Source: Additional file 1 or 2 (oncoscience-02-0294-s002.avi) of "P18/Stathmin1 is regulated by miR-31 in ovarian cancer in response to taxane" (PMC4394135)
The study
The authors work with KF-TX, a taxane-resistant subline of the human serous ovarian cancer line KF. They study the microRNA miR-31 and stathmin 1 (STMN1), a protein that regulates microtubule stability, using stable clones that carry a miR-31 precursor with GFP, or control clones with GFP only.

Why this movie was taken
To follow individual living cells through their cell cycles. It is a single grey phase-contrast view with no fluorescent marker shown. Which clone is filmed, miR-31 or control, is not stated for this file. No drug is mentioned for this experiment. Methods: 20x objective, 5% CO2, one image every 2 min for 36 h; the file has 721 frames. No clock or scale bar is visible in the first and last frames. Mitotic entry was scored by loss of the nuclear envelope or extensive rounding, exit by the first indentation of the plasma membrane.

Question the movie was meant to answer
How do individual cells progress through interphase and mitosis over time, and how long does each last?

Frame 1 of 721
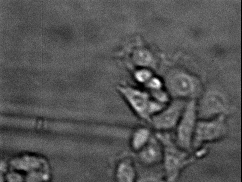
These ovarian carcinoma cells, from a taxane-resistant line, grow as small adherent islands, and most are in interphase: they lie flat against their neighbours, several with an intact nucleus and a prominent nucleolus, meaning the envelope is closed and ribosome production is under way. The cell at the island's upper edge spreads a thin, ruffled margin onto free substrate, as actin-driven lamellae do.

In interphase, microtubules organise transport and shape; at mitotic entry they are rebuilt into a spindle, and the cell rounds up as adhesions loosen and cortical tension rises. Anaphase waits until the spindle checkpoint finds every kinetochore attached. Stathmin binds tubulin dimers and promotes microtubule shrinkage, and in other cells its phosphorylation at mitosis lets the spindle form. Altering its level, perhaps through miR-31, could therefore change how long mitosis lasts. The movie tests that timing cell by cell; which clone this is remains unknown.

A few cells are compact and phase-bright, because thicker cells refract more light. The two brightest, side by side within the island, could be recent daughters, loosely attached cells or dying ones. The smooth oval cell below them, with no distinct nucleus, may be rounding for mitosis or respreading afterwards. One frame cannot decide; whether they divide, flatten or shrivel will.

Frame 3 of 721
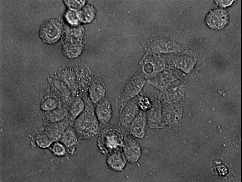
These are different cells, not the earlier island transformed: no adherent cell layer could rearrange this completely in two frames, so the movie has probably cut to another field. No division or death can be read from the change, and the fate of the bright pair and the smooth oval cell stays open unless that field returns.

Most cells here are again in interphase, spread thin and joined into two epithelial islands, and one holds a large clear vacuole. Beside them, several cells are nearly spherical. Rounding alone does not prove mitosis: so many in contact suggests cells that are poorly attached or not yet spread, although some could be mitotic. The two-lobed pair among them could be late cytokinesis or simply two touching cells. The small, coarsely granular body wedged within one island looks more like a dying cell or its remnant, since a mitotic cell usually keeps its volume and a smooth outline.

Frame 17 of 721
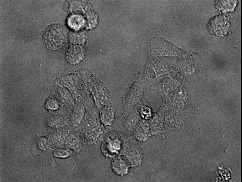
The same field continues, supporting a cut before it, and no cell completes mitosis: I see no new cleavage furrow or separating daughters. The islands instead behave as interphase epithelium, with cells shifting against one another while staying joined. The small bright cell on the left island's lower edge changes most, elongating along its neighbours by mid-interval and keeping that shape. This is probably cortical and adhesion remodelling, though a turning cell would look similar. Most outlines fade together, more likely from focus drift than from shared flattening, so lost nuclear edges cannot be scored as envelope breakdown.

The vacuole narrows, reopens and narrows again, suggesting a soft compartment deformed by its host cell, although focus contributes. The granular body stays compact and neither divides nor respreads, strengthening the reading of a dying cell or remnant. The large round cell between the islands keeps a bright, lumpy interior that rearranges, possibly degeneration or an engulfed cell. The two-lobed pair stays paired, leaving late cytokinesis unresolved.

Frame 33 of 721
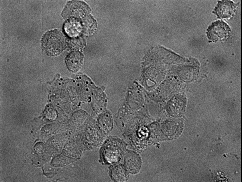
The islands behave as spreading epithelium in interphase. The small bright cell on the left island's lower edge loses its refractile, thick profile by mid-interval and ends as a broader, flat cell against its neighbours. This supports respreading over simple turning and argues against death; without its earlier history, I cannot say whether it had just divided. Nearby cells also push thin margins onto free substrate, probably by actin protrusion and new adhesions.

Several oval nuclei regain clear outlines in both islands, so those cells still have an envelope and the earlier fading was probably focus. The dark granules that become conspicuous near the left island's upper margin could be lipid droplets or vesicles, but focus also changes their contrast.

The compact granular body moves relative to its island without respreading, probably carried by migrating neighbours. The lumpy round cell and the bright cell in the upper cluster stay rounded. I see no cleavage furrow, so mitotic duration still cannot be scored.

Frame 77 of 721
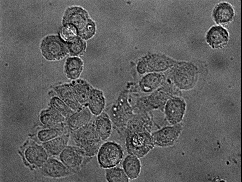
The islands are rearranging as contractile, still-connected epithelium: many cells draw into compact, domed shapes with sharper borders, while those at the left island's lower tip push a ruffled margin outward. Actomyosin tension pulling on junctions while edge cells protrude would explain both. In the right island, a pale polygon clears between cells, either a small gap or a very thin sheet. Focus adds to the sharpening, so contraction is only part of it.

The granular body loses brightness gradually and now sits within the outline of one rounded cell, so I revise "wedged between cells" to probably engulfed, or lying on top; engulfment would fit a neighbour clearing a dying cell. The lumpy round cell loses its bright interior and shows a smooth, nucleus-like inner contour, which weakens degeneration. The vacuole collapses to a slit, then reappears smaller.

Nuclear outlines persist in many compact cells, so this rounding is not mitotic entry. I see no cleavage furrow.

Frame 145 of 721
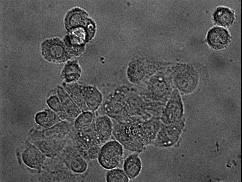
The right island has shifted from compaction to spreading. The pale polygon between its cells closes early, then their bodies broaden into a thin, overlapping sheet reaching toward the left island. Closure by neighbours spreading fits a small gap better than a stable thin sheet. Cells at the left island's lower tip also flatten, while those on its outer left flank stay domed, so tension and spreading vary locally.

The granular body loosens into scattered granules as its host flattens. This strengthens engulfment, with probable phagosomal breakdown, although debris dispersing on top could look similar. In the cell facing the left island, bright vesicles go from a cluster to an arc near its margin, perhaps following its spreading.

The rounded cell above the left island holds a transverse band throughout much of the interval. A metaphase plate is possible, but an internal boundary could look the same, and no chromosome separation or furrow follows. The large round cell between the islands also stays undivided, so its roundness alone gives no mitotic duration.

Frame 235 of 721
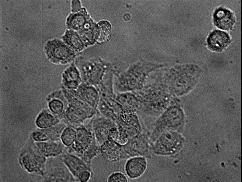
The two islands join into one sheet as the vesicle-rich cell of the right island migrates up beside the banded rounded cell, carrying its bright vesicles with it. Neighbours stretch behind it, and a thin or cell-free polygon opens again in the right island, probably because cells pull apart faster than others spread to fill the space.

The large round cell between the islands blebs at its edge from about frame 177, loses its smooth outline over some 20 to 30 frames, and is replaced by two rounded, granular bodies of similar size, one bright. Abnormal division with violent blebbing and death with fragmentation both fit, and I cannot choose between them.

In the upper cluster, the bright cell shifts outward and loses its glare within about ten frames while staying round. It may have changed height or leaked contents, but rupture is unproven. The cell at the cluster's top repeatedly pushes out and withdraws a blunt, smooth finger, as a strongly contracting cortex does when it blebs.

The banded cell becomes drawn to a point toward the upper cluster. Its band persists without chromosome separation, so an internal boundary now seems likelier than a metaphase plate, although a prolonged arrest remains possible.

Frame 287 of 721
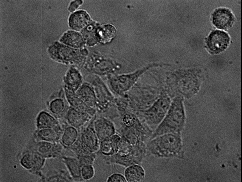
The right island is reorganising into polarised cells under tension. Its upper cell narrows and moves toward the left island, still tethered behind by a long, tapering tail. This fits actomyosin pulling the body forward while rear adhesions release slowly. A right-edge neighbour becomes triangular, drawn out between the cells above and below, and the pale polygon narrows to a wedge. Fine curved lines beside the migrating cell are probably stress fibres or folds in a thin lamella. The vesicle-rich cell reaches the upper cluster.

The disrupted round cell pushes out a bright, smooth bleb, which fades, brightens again and is gone from its edge by the end. Repeated blebbing favours death, but two rounded bodies remain, so failed or abnormal division stays possible. The engulfed-looking granules form a compact body again, so I overstated their breakdown.

The banded cell now shows a nucleus-like oval contour and has not divided, further weakening metaphase. In the isolated pair, the upper cell's large vacuole breaks into small spots, then disappears, without division.

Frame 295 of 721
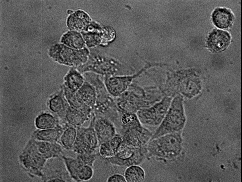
The migrating cell of the right island is pulling its body in faster than it frees its rear: the body shortens from a long taper to a rounded form with an oval nucleus, while the tail thins to a kinked thread, still attached. Contraction against a stubborn rear adhesion would explain this, though I cannot see the motors. Behind it, a neighbour shows a clearer body with a folded edge, and the wedge-shaped cell broadens, so space is being refilled by spreading.

In the upper cluster, bright contents beside the pale, ruptured-looking cell change position in nearly every frame, around a ring-like vesicle that persists. Such restless surface activity fits blebbing or a folding contact with a dying cell better than ordered division. The cell below draws in a small bleb.

At the left island's lower tip a domed cell flattens, while one on its flank rounds up smoothly. The latter is a candidate for mitotic entry, but detachment would look the same. The banded cell remains undivided, and I see no new furrow.

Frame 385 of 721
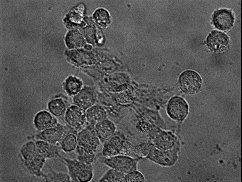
Three right-island cells become candidates for mitotic entry. The flat cell at the island's outer upper corner draws into a smooth sphere within about four frames near 331, and its nucleus-like contour can no longer be seen; thin strands, probably retraction fibres, anchor it to the sheet. The triangular neighbour does the same just before 385, keeping a short tail. Adhesion disassembly and rising cortical tension would explain both, but interphase cells that detach also round up and leave retraction fibres [PMC10165398], so a furrow must decide. Around 359 to 369 a third, granular sphere forms in the island's centre, where the migrating cell met an elongated neighbour, while a thin sheet spreads above it; I cannot tell which of the two rounded. The migrating cell's long tail shrinks to a stub, so its rear adhesion has probably released.

At the right island's base, a smooth round cell stretches abruptly after 381 into a long, narrow body. Anaphase elongation would do this; two separate bodies would decide.

The banded cell loses its point and becomes a spiky-edged ball. In the upper cluster, the top cell abruptly turns bright and irregular, and the pale cell, round again, extends a smooth finger, so both probably bleb and the earlier dimming need not have been rupture. Left-island cells dome up together, which suggests contraction rather than simultaneous mitosis.

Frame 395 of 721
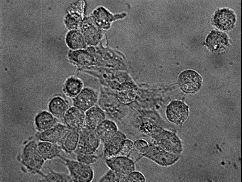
A cell at the base of the right island has probably completed cytokinesis. The round cell that had just stretched is pinched by about 387 into two small, similar-sized rounded lobes, which persist side by side. Their combined volume fits the parent's, as expected when an actomyosin ring cleaves a cell, and a smooth round parent came before them. Chromosomes are not resolved, so squeezing between neighbours cannot be fully excluded.

Contractile, blebbing activity dominates the upper cluster. The round cell at the cluster's outer edge pushes out a blunt finger that lengthens into a narrow arm by the end. Beside it, the bright fold swings across its cell and ends as a pale flap, which fits a moving bleb or membrane fold. The top cell loses its glare and resolves into a small round body with a pale lobe, so large-scale blebbing is likely and death unproven.

The triangular cell completes its rounding but keeps a thin tail, and the sphere above it stays tethered by fibres. Neither shows a metaphase plate or furrow, and the central sphere also stays whole, so mitotic entry remains unconfirmed in all three.

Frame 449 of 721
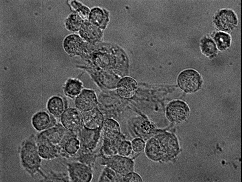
The lower cell of the isolated pair gives the movie's clearest division so far. It becomes angular near 421, then splits within about four frames into two similar-sized bodies that remain side by side, as expected when an actomyosin ring cleaves a cell after chromosome separation. One body keeps the parent's bright inclusion, and the other soon shows a nucleus-like inner contour, which favours living daughters, although neither respreads. The parent was already round, so its mitotic entry cannot be read from shape.

The round cell at the upper cluster's lower edge loses its concentric, nucleus-like contour around 403 to 409 and becomes a smooth, evenly granular sphere: a candidate for mitotic entry marked by envelope loss rather than rounding alone. Below it, another cluster cell has spread flat beside the vesicle-rich cell, each with its own oval nucleus.

The two tethered candidates and the central sphere stay round without a furrow, so if they are mitotic, they are lingering. Two elongated cells at the right island's outer base compact into one rounded mass with an internal boundary, which suggests tight adhesion or overlap more than fusion. The upper cluster's finger retracts quickly and other fingers come and go, so these are probably blebs.

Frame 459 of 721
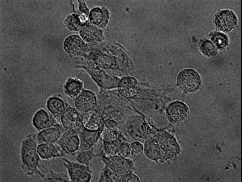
No cell divides in this short interval. The round cell in the right island's centre stays spherical; a line crossing it continues into a neighbour's border, so it is overlap rather than a furrow. The two tethered spheres also remain undivided, which means any mitosis in these three is being held for a long time.

The smooth sphere at the upper cluster's lower edge keeps its even texture with no nucleus-like contour, as a cell in early mitosis would, and the upper isolated cell likewise stays round and whole.

The bodies from the isolated division stay together, and one becomes smoother beside a small dark fragment, possibly a shed bleb. This slightly favours living daughters, without excluding death.

At the left island's inner edge, a domed cell gradually resolves into two unequal lobes; a shifting neighbour or a bleb explains this as well as cytokinesis. Cells on the outer flank separate more clearly, and one below draws out a pointed process, suggesting contraction against remaining attachments.

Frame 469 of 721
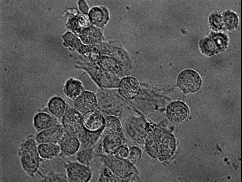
The upper cell of the isolated pair gives a second clear division. It is still round at 463, becomes slightly squared, then a furrow cuts it within about six frames into two similar-sized bodies, as an actomyosin ring would. The furrow marks its mitotic exit, but the cell was already round, so its entry remains unscored. Neither daughter respreads, and the bodies from the first isolated division stay rounded beside them.

Almost at the same time, the smooth sphere at the upper cluster's lower edge lengthens within about four frames into a rough-edged body with a waist and bright, lobed contents at its far end. Anaphase elongation fits well: blebs at the poles are known to vent pressure in dividing cells [PMC7423972]. It had lost its nucleus-like contour around 403 to 409, so this mitosis lasts roughly 60 file frames if the two bodies separate.

The central right-island cell and the two tethered spheres remain undivided. At the left island's inner edge, one cell rounds into a bright-rimmed disc with a dark bar across it. A metaphase plate could look like this, but so could overlap, and detachment could also explain the rounding.

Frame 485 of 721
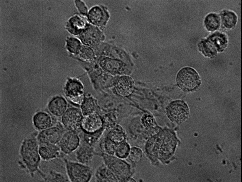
The rounded cell just below the banded cell probably divides at the end of the interval. Smooth, with no visible nucleus since about 446, it lengthens near 481 and by 485 has become two bodies: a bright lobe lying against the banded cell and a smaller rough body on the other side. The banded cell itself stays whole, so the lobe is a product of its neighbour, in line with anaphase and cleavage.

Beneath the upper cluster's folded cell, the elongated body becomes a round cell beside a paler, blebbing lobe, which makes division there probable. The lobe partly overlaps the flat cells beside the cluster.

A domed cell at the left island's inner edge, next to the bright-rimmed disc, may also be dividing. It separates into upper and lower bodies, and both become irregular with rounded blebs that are mostly gone by the end. Anaphase with polar blebbing would fit, but the two parts may already have been neighbours, and death is possible.

The bodies from the second isolated division round up smoothly and part slightly, favouring completed cleavage; the first pair stays rough and joined. The bright-rimmed disc, the central cell and both tethered spheres remain undivided, while the compacted mass at the outer base sends out small spikes, suggesting renewed adhesion.

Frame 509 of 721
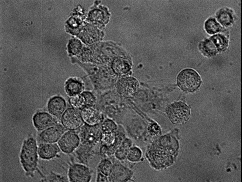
The upper cluster's folded cell enters its most violent surface activity so far: its bright fold breaks into many small vesicles over the cell by mid-interval, then a compact ring-shaped body remains with a clump of fragments outside it. Repeated cortical detachment and shedding, as in apoptosis, fit better than a single moving fold, although no death marker confirms this.

Below the banded cell, the two bodies from the recent division stay separate, one bright and granular and the other small and darker, while the banded cell remains a whole sphere. Their persistence favours cleavage over a transient bleb.

Beside the cluster, two flat cells have slid past each other. The one from the cluster's base contracts late into a small, dark-rimmed, blebbing body, while the vesicle-rich cell stays spread with its own oval nucleus. The small size and rough surface fit detachment or death better than mitotic rounding.

The mass at the outer base resolves into two bodies, one with a nucleus-like oval. Two cells entered it, so this supports adhesion over fusion and need not be division. Both tethered spheres and the central cell remain undivided, making any mitosis there prolonged; the lower sphere's surface roughens.

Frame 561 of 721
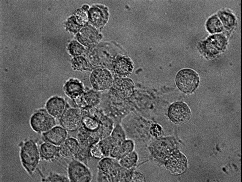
A flat cell between the upper cluster and left island enters mitosis as far as shape can show. It stays spread with a nucleus and dark nucleoli until about 549, then draws in its long free edge and becomes an oval and finally a smooth sphere by about 559; the nuclear contour is lost as it rounds, near 553. Loss of the envelope together with fast rounding fits mitotic entry better than simple detachment.

In the left island, the bright-rimmed disc keeps its round shape until 549, then within one recorded step gives way to a pale, flat area and a small bright oval. Soon a pale lobe and a dense, dark-rimmed body lie side by side, the second cupped by neighbours. The suddenness suggests division, with one daughter riding high on its neighbours, but death with a condensing, engulfed remnant remains possible.

Beneath the upper cluster, the pale lobe compacts into a small rough body beside its round partner, strengthening division. The first isolated division loses its clear cleft; overlap is likely, although furrow regression is possible. Nearby lobed cells respread into tapered shapes. At the outer base, one cell flattens as its partner stands out as a smooth sphere, further opposing fusion. Both tethered spheres remain undivided.

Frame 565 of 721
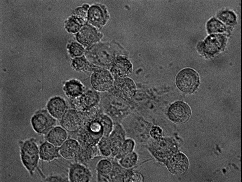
The bright body left when the disc cell broke up keeps rounding: it goes from an oval to a narrower one, then to a small smooth sphere set in a dark rim, with a neighbour curved around it. A compact daughter perched on the sheet would look like this, and so would a condensing corpse being engulfed; a fluid-filled vacuole could also look as smooth. The other bright granular cell lower in that island loses its glare and merges with flat neighbours, so it has probably flattened or slipped beneath them.

Both tethered spheres now show a concentric, nucleus-like inner contour, as does a domed cell on the left flank. A shared focus shift probably reveals them together. A closed nuclear envelope would mean these spheres are rounded interphase cells, but a thick sphere can also produce such a ring optically, so their stage stays open.

The newly rounded cell between the upper cluster and left island stays undivided, and I see no new furrow. The second isolated division's daughters remain separate; the first pair's cleft stays ambiguous.

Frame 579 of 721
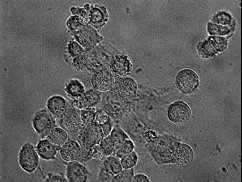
The bright body in the left island loses its density. It broadens early from a smooth sphere into a textured body, its dark rim fades, and by 577 a second small round body of similar size lies beside it. Two such bodies where one rounded cell stood strengthen division of the disc cell, with the perched daughter settling among its neighbours. Swelling and leakage of a dying cell would also dilute its contents, and focus may add to the change.

In the isolated group, the first division's cleft returns and stays, favouring overlap over furrow regression. One body of the second pair develops an internal cleft, which could be its partner shifting, fragmentation or a further split. The upper cluster briefly extends a straight, narrow arm, which is replaced by small round beads; blebbing and fragmentation, as in dying cells, fit best.

The tapered cell on the left island's outer flank contracts into a smooth oval, either mitotic rounding or detachment. At the outer base, the partner cell stays a smooth dome over its flatter neighbour and does not divide, so mitosis remains possible there. Both tethered spheres remain undivided, and the upper one's nucleus-like contour fades, so it remains weak evidence for interphase.

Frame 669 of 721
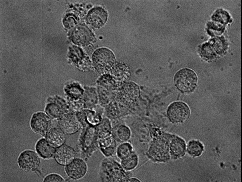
The smooth cell that rounded between the upper cluster and left island divides, which makes it the best-timed mitosis. A faint band crosses the sphere near 603, a cleft appears by 605 to 607, and two small bodies sit side by side by 611, flattening partly as daughters rebuilding adhesions would. Loss of its nuclear contour to cleavage takes roughly 55 file frames.

At the outer base, the smooth partner cell lengthens at 595 to 597, throws out a bright lobe on a thin bridge, and settles by about 619 into two similar-sized rounded bodies. Anaphase and cleavage with strong polar blebbing fit better than shedding of a fragment.

The vesicle-rich cell beside the cluster keeps a flat body and a nucleus until about 653, then snaps into a large smooth sphere without it: a strong new candidate for mitotic entry. The small rough body next to it stays separate.

In the upper cluster, the cell on the outer side loses its ringed, nucleus-like contour and becomes a smooth sphere by about 637, while the folded cell dissolves into granular debris and the small ring-marked body persists beside it. The smooth sphere is therefore a surviving neighbour, possibly entering mitosis. Both tethered spheres and the central sphere remain undivided.

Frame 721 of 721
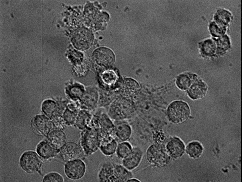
The upper tethered sphere has probably divided at last. It stays smooth until about 697, contracts and brightens, then bursts into an elongated, violently blebbing body and settles by about 711 to 721 as two similar-sized rounded cells. Anaphase and actomyosin cleavage with cortical pressure venting at the poles would give this; death while dividing would start in the same way, so the bodies' survival must decide. It had been round for about 366 frames, half the movie, so a greatly prolonged mitosis, perhaps held by the spindle checkpoint, is plausible. It may instead have detached first and entered mitosis later. The lower tethered sphere, the central sphere and the newly rounded vesicle-rich cell remain undivided, so their timing is cut off.

In the upper cluster, the small ring-marked body breaks into granular debris from about 697, which fits death. The smooth sphere beside it, a separate cell, stays whole until about 711, then blebs over its whole surface and becomes lobed: the same pattern as the tethered sphere, so early anaphase is likely, though death is possible. Below the vesicle-rich cell, a granular body condenses into a bright, dark-rimmed one, either dying or rounding on top of its neighbour.

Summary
These ovarian cancer cells couple shape to the cell cycle. In interphase they flatten, join and pull on neighbours; before division they loosen adhesions and round up, and a contractile ring then cleaves them. Spindle, chromosomes and checkpoint are not resolved here.

After an apparent change of field by frame 3, islands moved as interphase epithelium. They compacted (frames 33–77), spread (77–145) and merged (145–235); one large round cell broke into two bodies near 180–230, by abnormal division or death. Two cells rounded into tethered spheres (near 331 and 383), and a third sphere formed in the right island's centre (359–369). Probable divisions then followed: a cell at the right island's base (381–387), the two isolated cells (421–425 and 463–471), the cell at the upper cluster's lower edge (from 463), the neighbour below the banded cell (481–485), a cell at the outer base (595–619), a flat cell that had rounded near 551 (605–611) and, amid violent blebbing, the upper tethered sphere (697–721). Other bodies fragmented, probably dying. By the end most cells were rounded or domed.

One file frame represents about 1 minute if distinct images are 2 minutes apart, or 3 minutes if the file spans 36 hours.

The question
The movie answers this partly. No cell could be followed from its birth to its next division, so interphase length is unmeasured.

Two mitoses have both ends. The flat cell takes roughly 55 file frames from loss of its nuclear contour and rounding to cleavage. The cluster cell takes roughly 60, from contour loss near 403–409 to elongation near 467. Both are about 1 hour or 3 hours, depending on the time scale. Elongation and cleavage themselves take only about 4–8 frames. By contrast, the upper tethered sphere stays round for about 366 frames (6 or 18 hours) before it apparently divides, and the lower one is still undivided after about 336. That could be prolonged mitosis, or detachment followed by later mitosis. Without clone identity, no effect of miR-31 or STMN1 can be inferred.

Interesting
1. *Two kinds of rounding.* Two cells pass through in about 55–60 frames, while three right-island neighbours stay round for more than 330. This could mean checkpoint delay in some cells, or rounding uncoupled from mitosis; detaching interphase cells also round up with retraction fibres [PMC10165398]. The difference in duration is clear; its cause is uncertain. Filming labelled histone and tubulin, with and without checkpoint (MPS1) inhibition, would separate these.

2. *Division without spreading, close in time.* The two isolated cells cleaved about 44 frames apart, and their daughters stayed rounded. They could be sisters with inherited timing and weak anchorage dependence, as ascites growth would require. Cleavage is fairly sure; kinship is a guess. Lineage tracking, and comparing adhesive with non-adhesive substrates, would test this.

3. *Violent blebbing at exit, and lasting loss of spreading.* Several rounded cells burst into blebs and then resolved into two bodies, and few respread. Blebs at the poles normally vent pressure in division [PMC7423972], so an overactive cortex or death at mitotic exit could explain the violence. In the companion movie, whose clone is also unknown, most cells are flat at the end, so loss of spreading is not inevitable in this assay. The blebbing is clear; its cause is a guess. Histone and caspase reporters, and reduced myosin activity, would test it.

